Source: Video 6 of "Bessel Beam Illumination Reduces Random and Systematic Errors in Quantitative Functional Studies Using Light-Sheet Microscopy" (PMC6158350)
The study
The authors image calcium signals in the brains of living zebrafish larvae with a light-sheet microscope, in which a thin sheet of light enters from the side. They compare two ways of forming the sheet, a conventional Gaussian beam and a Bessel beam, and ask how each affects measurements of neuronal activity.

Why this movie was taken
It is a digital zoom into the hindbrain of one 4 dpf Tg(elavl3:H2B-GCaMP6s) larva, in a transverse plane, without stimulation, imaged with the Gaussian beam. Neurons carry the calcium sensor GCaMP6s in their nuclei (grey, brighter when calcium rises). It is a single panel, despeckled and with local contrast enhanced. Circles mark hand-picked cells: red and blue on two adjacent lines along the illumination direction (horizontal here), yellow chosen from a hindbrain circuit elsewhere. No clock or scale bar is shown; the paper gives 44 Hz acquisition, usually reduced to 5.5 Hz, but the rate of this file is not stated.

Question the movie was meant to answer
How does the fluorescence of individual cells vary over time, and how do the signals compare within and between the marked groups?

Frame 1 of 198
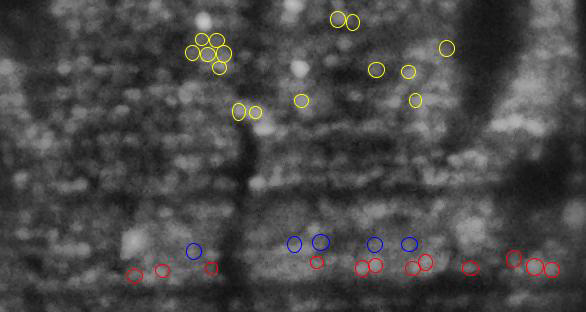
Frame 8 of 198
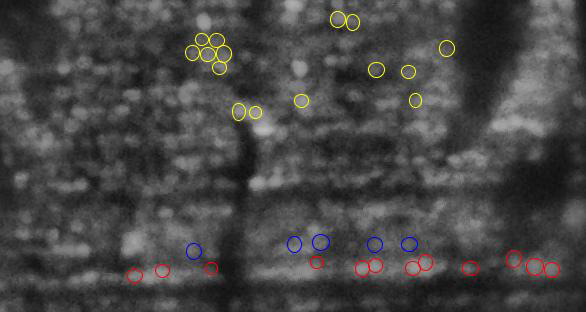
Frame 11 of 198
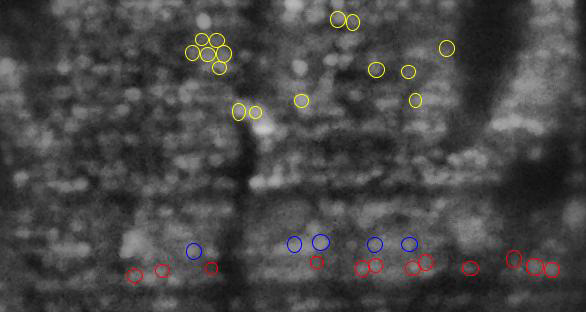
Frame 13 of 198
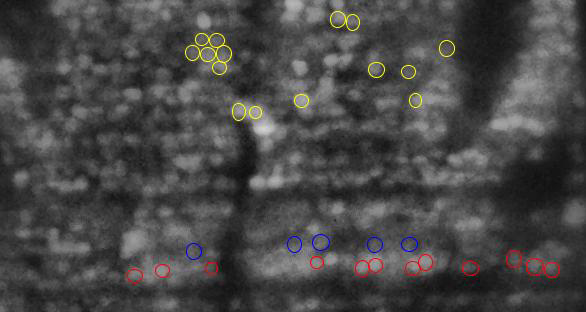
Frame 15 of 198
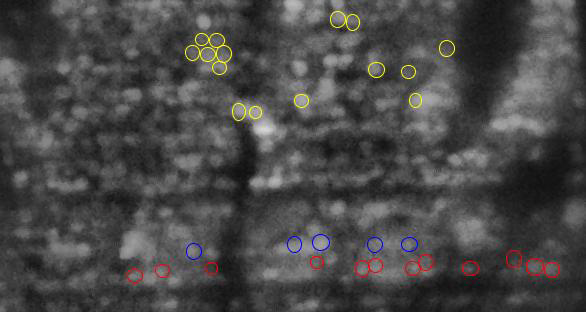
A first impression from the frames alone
Neighbouring beam rows trade brightness, as if light were steered between them rather than blocked. Seen: red-row nuclei and the diffuse tissue between them brighten together on both sides of the midline while the blue row darkens, then reverse within a frame or a few (clear at 8, 13, 49, 56, 147 and 186). My earlier measurement gave a fast red-blue correlation near -0.89. Known: nuclear GCaMP6s decays over seconds, so at 5.5 Hz it could not do this. Inference: a simple absorber would only darken one row. Reciprocal gain next door suggests a moving refractive object, perhaps a blood cell acting as a small lens, that displaces the beam. This would create false synchrony within a row and false anticorrelation between rows, which resembles a mutually inhibiting circuit.

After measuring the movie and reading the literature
Passing blood cells make neighbouring light stripes alternate
In this fish-brain movie two neighbouring stripes of cells brighten and dim in opposition, a false signal the authors already blamed on flowing blood cells, and a raw movie of another larva suggests such cells sometimes add light as well as cast shadow.

The swap is real, but it is already in the source paper. In movie 6 the two rows correlate at -0.88, and 68 of 69 frames with a large red change show the opposite sign in blue. The left side is weaker (r = -0.61; 47 of 60 frames). Three of the six named frames are clear (13, 49, 56); 147 is moderate, 8 mostly blue loss, 186 not a swap. Not every red cell joins in, and a third row also takes part.

The authors chose these cells for this effect, plot the negative block in Figure 4j, give -0.571, and call it an obvious haemodynamic artefact of alternating shadows. My ROIs give -0.57. It is not neural: it changes within a frame, includes tissue between nuclei, and follows the beam. In another larva it occurs in 42 of 548 rows with Gaussian light and 0 of 543 with Bessel.

What remains is whether light is steered or blocked. The decisive tests (unenhanced movie 6, calcium-insensitive marker, opposite-side light) cannot be run on these files. Contrast enhancement matters: simulated, it gives neighbour correlations near -1, but amplitudes of at most about 13%, too small for the slope of -0.77.

Raw movie 1 helps. Presumed blood cells move upstream through the same rows as travelling bright and dark bands. In about 114 of 166 active frames one row rises and another falls beyond five quiet SDs, which blocking alone does not give. Averaged over 107 object frames, dark flanks lie about 10 pixels from a relatively bright centre. That centre exceeds the quiet baseline beyond shuffle on the left (+2.8%) but not on the right (+0.9%). Net loss dominates on both sides (net/gross -0.74, -0.94). So 'steered rather than blocked' is too strong; 'blocked, with some redistribution' fits one movie of one larva. Lens action and diffraction were not separated.

Carrying this to movie 6 is inference, and one result weakens it: movie 1 binned eightfold keeps little neighbour opposition (median -0.06), possibly because its cells run along many rows. Some residual dimming also remains with Bessel.

The nearest other paper opened, PMC6376877, scores bright and dark stripes and shows false anticorrelation. What may be new is only the cell-aligned profile, in one movie. Supplementary Figures S6-S7 were read as text but not viewed.

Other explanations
1. Contrast enhancement invents the neighbour's loss. For: movies 5-6 are enhanced; simulated CLAHE on one band gave neighbour correlations of -0.92 to -1.00 (low-noise simulation), so r alone does not exclude it. Against: neighbour amplitude was at most about 13% of the band and 7% in a second test, versus slope -0.77 at 19 px; bands exist in raw movie 1; the authors' -0.571 matches, and their Methods describe traces from the 16-bit stacks. Authors' settings unknown. 4% as main cause; partial contribution possible.
2. Pure blocking with alternating shadows (paper's wording). For: net loss dominates in movie 1; right-side centre not above shuffle; about 52 of 166 frames lack two-signed rows; blue skew -0.59. Against: +17% frames; about 114 of 166 two-signed frames; red skew +0.51; 68 of 69 zero-lag opposition. 20% for movie 1, about 30% for movie 6.
3. Neural inhibition. Against: single-frame changes, inter-nuclear tissue included, follows the beam, not repeated with Bessel. Below 1%.
4. Sample motion over static stripes: shift SD 0.025 px, r = -0.04. Below 1%.
5. Diffraction round an opaque cell versus lens action: not separable.

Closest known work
Nearest: PMC6158350 (source; opened): same cells, same anticorrelation, same blood-flow cause; describes shadows.
PMC6376877 (passages opened): zebrafish light-sheet, both dark and bright striping scored, stripes giving false correlation or anticorrelation, wobbling ones probably from blood flow; no cell-aligned profile in the passages read.
PMC3620503 (passages opened): blood-cell flicker bands described as absorption and thin shadow; neurons excluded.
PMC13016137 (passages opened): stripes arise where structures absorb, scatter or refract; not specific to moving blood cells.
Left as possibly new: only the cell-aligned dark-flank, relatively bright-centre profile in one movie.

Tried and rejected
Measurements against my reading: light not conserved (net/gross -0.29 per frame; -0.74, -0.94 triggered); right-side centre within shuffle; eightfold binning of movie 1, nearest to movie 6's rate, leaves median -0.06, minimum -0.43 in 36 samples, so transfer to movie 6 is not demonstrated; the zero-lag opposition in movie 1 turns to +0.57 at lag 3 frames, so part of it is simply a travelling pattern; total kymograph SD falls only from 0.047 to 0.031 with Bessel, start-up drift included, and Bessel object-triggered dimming remains at 4-5% (46 fainter detections); simulated CLAHE gives near -1 correlations, though small gains; red-red as low as -0.46.
Corrected: my earlier '0-7%' enhancement effect omitted a check, where it reached about 13%.
Replaced: constant-velocity co-moving average, which mixed curved tracks. Rejected: frame 186 as an example; strict conservation in movie 6 (row-sum SD 3.1 vs 8.7 expected if independent) because enhancement makes it non-photometric. A check failed part-way and was rerun as 36. Search covered open papers only.

